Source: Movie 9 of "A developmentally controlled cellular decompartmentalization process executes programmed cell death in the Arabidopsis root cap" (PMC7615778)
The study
The authors film lateral root cap cells of living Arabidopsis thaliana seedlings, which die as a normal part of development, and follow organelles, membranes, calcium and pH with fluorescent reporters. The escape of nuclear-targeted fluorescent protein from the nucleus (nuclear envelope breakdown) is their reference time point.

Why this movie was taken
It follows calcium in wild-type cells. A 4-day-old untreated Col-0 seedling expresses the calcium sensor YC3.6 targeted to nuclei (pPASPA3::NLS-YC3.6), so the bright ovals are nuclei. Left panel: sensor fluorescence, cpVenus in green and CFP in magenta, white where both overlap. Right panel: false-colour cpVenus/CFP ratio of the same field; a higher ratio means more nuclear calcium (no colour key is visible). Maximal projection of 3 confocal slices, registered to compensate for root growth. The clock (h:min:s) runs from 0 to 45 min in 16 frames, about 3 min apart. No scale bar is visible.

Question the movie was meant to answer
Does nuclear calcium change in root cap cells around the time they die, and if so, when and in what pattern?

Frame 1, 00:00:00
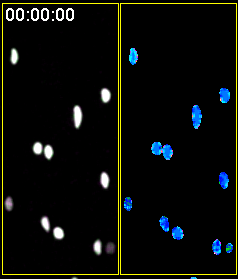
The lateral root cap is a sheath of cells around the growing root tip. From other work, its cells prepare for death as they mature, switching on genes such as PASPA3, and then die in sequence beginning with the oldest, farthest from the tip. Here the PASPA3 promoter drives the sensor, so the eleven or so labelled nuclei belong to cells that have probably already acquired competence to die. Two nuclei are much fainter, both in the half of the field that is probably nearer the tip, and may belong to younger cells just starting expression, although lying deeper would also dim them.

When calcium binds YC3.6, the sensor folds and passes more energy from CFP to cpVenus, raising the ratio. Calcium can probably pass between cytosol and nucleus, so a nuclear rise could report a cell-wide signal. The movie asks whether such a rise accompanies death.

For now the cells appear alive and at rest: every nucleus holds its sensor within a sharp outline, indicating an intact envelope, and ratios are similar and apparently low across cells. The nucleus farthest from the presumed tip reads slightly higher, but one frame cannot show whether its calcium is rising. Scattered extreme pixels at nuclear rims, where signal is weak, are probably ratio noise.

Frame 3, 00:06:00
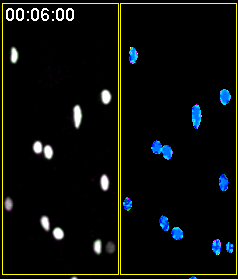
The cells stay alive and near calcium rest over these six minutes: every nucleus keeps its sensor inside a sharp outline, so no envelope has broken down, and no nucleus shows a sustained rise in ratio. The nucleus farthest from the presumed tip rose slightly further at 3 min and fell back by 6 min, now only a few per cent above most others, so its higher starting value was not the start of a steady climb.

One nucleus near the presumed tip, beside the faintest one, also read somewhat higher at 3 min and was lower again by 6 min. Either change could be a brief calcium fluctuation, but a single time point cannot separate that from ratio noise. In other plant cells calcium transients can pass in seconds to a minute or two, so sampling every 3 min could also miss some. Patchy values in the two faint nuclei probably reflect weak signal.

This quiet stretch provides the baseline: competence to die, if these cells have it, does not by itself require persistently rising nuclear calcium.

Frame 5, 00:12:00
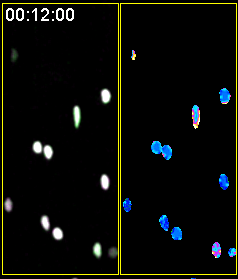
The cell farthest from the presumed tip has fired a large calcium signal and is now probably dying, in keeping with the expected oldest-first order. Its nucleus was near rest at 6 min, but by 9 min the ratio had reached the top of the scale throughout, while the sensor still filled a sharp outline. Calcium therefore rose within one 3-min step, before visible loss of containment. By 12 min most sensor signal had gone, as expected if the envelope had broken down and the sensor escaped, though quenching or degradation could add to the loss. The ratio of the faint remnant says little about calcium.

The elongated nucleus nearby has now begun a similar rise while still intact; its lower core may reflect detector saturation rather than a calcium gradient. A nucleus near the presumed tip, beside the faintest one, also reads higher, more patchily. Other neighbours stay at baseline, so the signal starts cell by cell, not as a tissue-wide wave.

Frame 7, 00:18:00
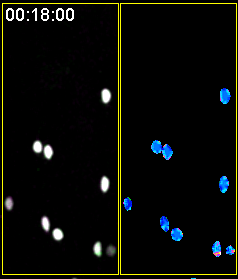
A second cell has now repeated the sequence of a calcium rise followed by loss of nuclear containment, and its remains suggest the order in which compartments fail. The elongated nucleus, high in calcium but intact at 12 min, had lost its compact signal by 15 min. The very faint sensor left then lay along two parallel edges of a long cell with little between them, so the envelope had broken down while the sensor was probably still confined to thin cytoplasm around an intact vacuole. By 18 min the edges no longer stood out and the faint signal had spread into the space between them, as expected if the vacuole collapsed within this step. It is weighted toward CFP, perhaps because cpVenus is more sensitive to acid; in other work on these cells the cytosol acidifies before the vacuole collapses (PMC11530775). The first cell's remnant had gone by 15 min.

The patchy nucleus near the presumed tip returned toward baseline at 15 min and reads higher at one end at 18 min, still intact. If real, such modest fluctuations do not lead immediately to death.

The other neighbours stay intact and near baseline, including one whose nucleus lies farther from the presumed tip than the second dying cell's, so death order is not strictly positional.

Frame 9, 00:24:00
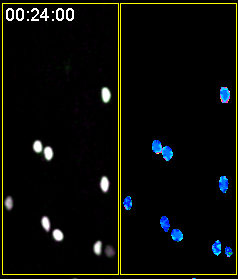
The remaining cells stay alive: no further envelope has broken down in these six minutes, and all nine nuclei still in view hold their sensor in sharp outlines. Two deaths nearby have therefore not set off an immediate chain of deaths among the neighbours. The second cell's corpse stays faintly and evenly filled with CFP-weighted signal, in keeping with a vacuole that has already collapsed.

The surviving cell farthest from the presumed tip may now be starting its own calcium rise. Its nucleus read near baseline at 21 min, but by 24 min a high-ratio rim almost encircles it, more complete than the scattered edge pixels in other nuclei, and its overall ratio is about 6% above its usual level. The unchanged core could be saturated in both channels, which would hide a rise, so the dimmer rim might reveal it first. The two channels remain aligned over this nucleus, so misalignment is an unlikely cause, but one frame cannot exclude measurement noise.

Near the presumed tip, the patchy nucleus has fallen back toward baseline without losing containment. This supports the view that such fluctuations, if they are calcium at all, do not commit a cell to prompt death.

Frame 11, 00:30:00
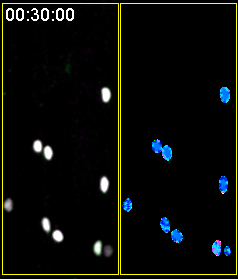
The patchy cell near the presumed tip shows another ratio rise while its nucleus stays intact, smaller than the one it survived at 12 min. From near its resting level at 24 min, its ratio climbed over most of the nucleus by 27 min and reached high values along one flank and parts of the edge by 30 min, about 10% above its usual level overall, as the sensor's balance shifted toward cpVenus. Two successive steps upward make noise less likely, and the channels stay aligned over this nucleus, so movement is not an obvious cause of the one-sided edge. The climb is slower and less uniform than in the two cells that died, so it may be another passing fluctuation or the approach to a death signal.

The surviving cell farthest from the tip has not entered the sequence: its high rim was gone by 27 min and has not returned. If it reported calcium, it was a brief transient that did not lead to prompt death. All nine nuclei still contain their sensor, and the others remain near baseline.

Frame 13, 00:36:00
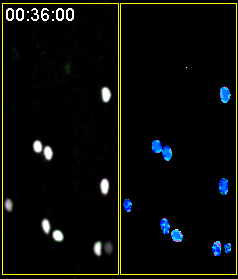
The surviving cells may be producing brief calcium transients that do not lead directly to death. At 33 min one nucleus of the middle pair had a nearly complete high-ratio rim, stronger on one flank, with its overall ratio about 8% up, and was back near baseline by 36 min with its sensor still contained. The rounder nucleus of the pair nearer the presumed tip now shows a similar, weaker rim. These rims appear in one cell at a time while close neighbours stay low, and the two channels stay aligned over each nucleus, so a shift is unlikely. Changes this small and lasting one frame could still be measurement noise, and saturation hides the cores.

The patchy cell's climb has also subsided: most of its nucleus is near baseline, with one end still high. All nine nuclei remain intact, so no third death has followed. The first dying cell's rise was far larger than any of these. The second's, caught in a single frame with a saturated core, was only somewhat larger than the patchy cell's peak at 12 min, so height alone may not separate death from survival.

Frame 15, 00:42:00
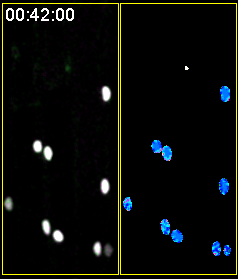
No further cell has entered the death sequence: all nine remaining nuclei keep their sensor inside sharp outlines, and none shows a rise like those that preceded the two losses. About half an hour after the first calcium rise, the neighbours still show no sign of following.

The rounder cell's rim had already vanished by 39 min, and the patchy cell stays mostly near baseline. Small one-frame changes of about 5% now appear in other nuclei, one at 39 min and another at 42 min. They could be small calcium transients or measurement flicker, and this sampling cannot tell them apart. The dim nucleus at the side of the field has shifted further toward cpVenus by 42 min, a possible modest calcium rise, but one time point cannot establish it.

In the region where the cells died, faint signal seen mainly in the cpVenus channel is building up. A tiny spot, growing since about 24 min, is now bright enough to enter the ratio, and a dim ring has appeared where the first cell's nucleus stood. Corpse residue or autofluorescence could explain both, and their extreme ratio should not be read as calcium.

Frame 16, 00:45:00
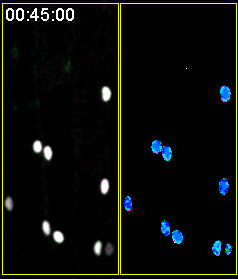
The nine surviving cells end the movie alive and close to calcium rest, each nucleus still holding its sensor. The dim nucleus at the side of the field has swung back toward CFP and a low ratio, so its possible rise at 42 min was a passing fluctuation or noise. The patchy cell reads modestly higher again, within the range it has already wandered through without dying. Its faintest neighbour also leans toward CFP, where weak signal makes the ratio unreliable. The spot in the dead cells' region has mostly dropped below the ratio's threshold but persists in the cpVenus channel, as does the ring at the first nucleus's place, so both are lasting residue or autofluorescence.

Overall, two of eleven cells died, each after a calcium rise detected one 3-min frame before containment was lost. The rise is therefore cell-autonomous in appearance and closely tied to death. In the second cell the sensor still avoided the cell's centre at 15 min, so wholesale vacuole rupture probably came after the calcium rise and did not cause it. Whether the rise triggers death or reflects subtler leakage from vacuole, apoplast or organelles cannot be settled by this timing alone.

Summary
Lateral root cap cells die in turn as they mature, and here a nuclear calcium sensor driven by the PASPA3 promoter marks cells probably competent to die. At 0–6 min all eleven cells held the sensor in intact nuclei near calcium rest. By 9 min the cell farthest from the presumed tip showed at least a doubled ratio throughout its nucleus, and by 12 min about 80% of its cpVenus signal was gone, consistent with nuclear envelope breakdown. The elongated nucleus nearby repeated the sequence: high but contained at 12 min, reduced to faint haze by 15 min. That haze first lined the cell's edges, then filled its interior by 18 min, suggesting that the vacuole collapsed after the envelope failed. The other nine cells kept intact nuclei to 45 min. One of them, near the tip, rose patchily by about 20% at 12 min and recovered, then fluctuated more weakly at 18 and 30 min. Other work reports that raised calcium and acidity are sufficient to trigger death in mature root cap cells (PMC11530775); this movie shows only the timing. Brief rim changes of 5–8% in other nuclei could be small transients or measurement flicker.

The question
Yes: nuclear calcium rises strongly just before containment is lost, so the timing is answered fairly clearly, though from only two cells. The first cell was near rest at 6 min, high but intact at 9 min, and mostly emptied by 12 min. The second was at rest at 9 min, high but intact at 12 min and lost by 15 min. Each rise therefore began less than about 6 min before loss. The pattern is one steep rise in individual cells while most neighbours stay low. Pattern is answered only partly: 3-min sampling could hide oscillations or waves, saturation hides nuclear cores, and ratios after breakdown are unreliable. Cause is not tested, although the second cell's vacuole probably still excluded the sensor at 15 min, which argues against gross vacuole rupture as the calcium source.

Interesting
1. One cell near the tip survived a ratio rise at 12 min that approached the one seen in the second dying cell. Calcium may need to pass a threshold or last long enough to kill, or this cell may lack competence. I am moderately confident the rise is real, since CFP fell while cpVenus rose and the channels stayed aligned. Test: faster, unsaturated imaging with a calcium-insensitive control sensor, following such cells until death.

2. Both dying nuclei looked narrower while calcium was high and the sensor still contained, by roughly 12% in the elongated nucleus and 7% in the first. They may shrink through water loss or chromatin condensation before the envelope fails. Confidence is low: cpVenus signal also fell by 10–17%, and dimmer, less saturated edges look thinner. Test: unsaturated 3D imaging with histone and envelope markers.

3. Two cells in the same region died about 3 min apart, while another at a similar distance from the tip survived at least 30 min longer. The deaths may be linked by a local signal, or merely reflect similar maturity. Confidence is low with two deaths. Test: spacing statistics across many roots, and laser-killing single cells.

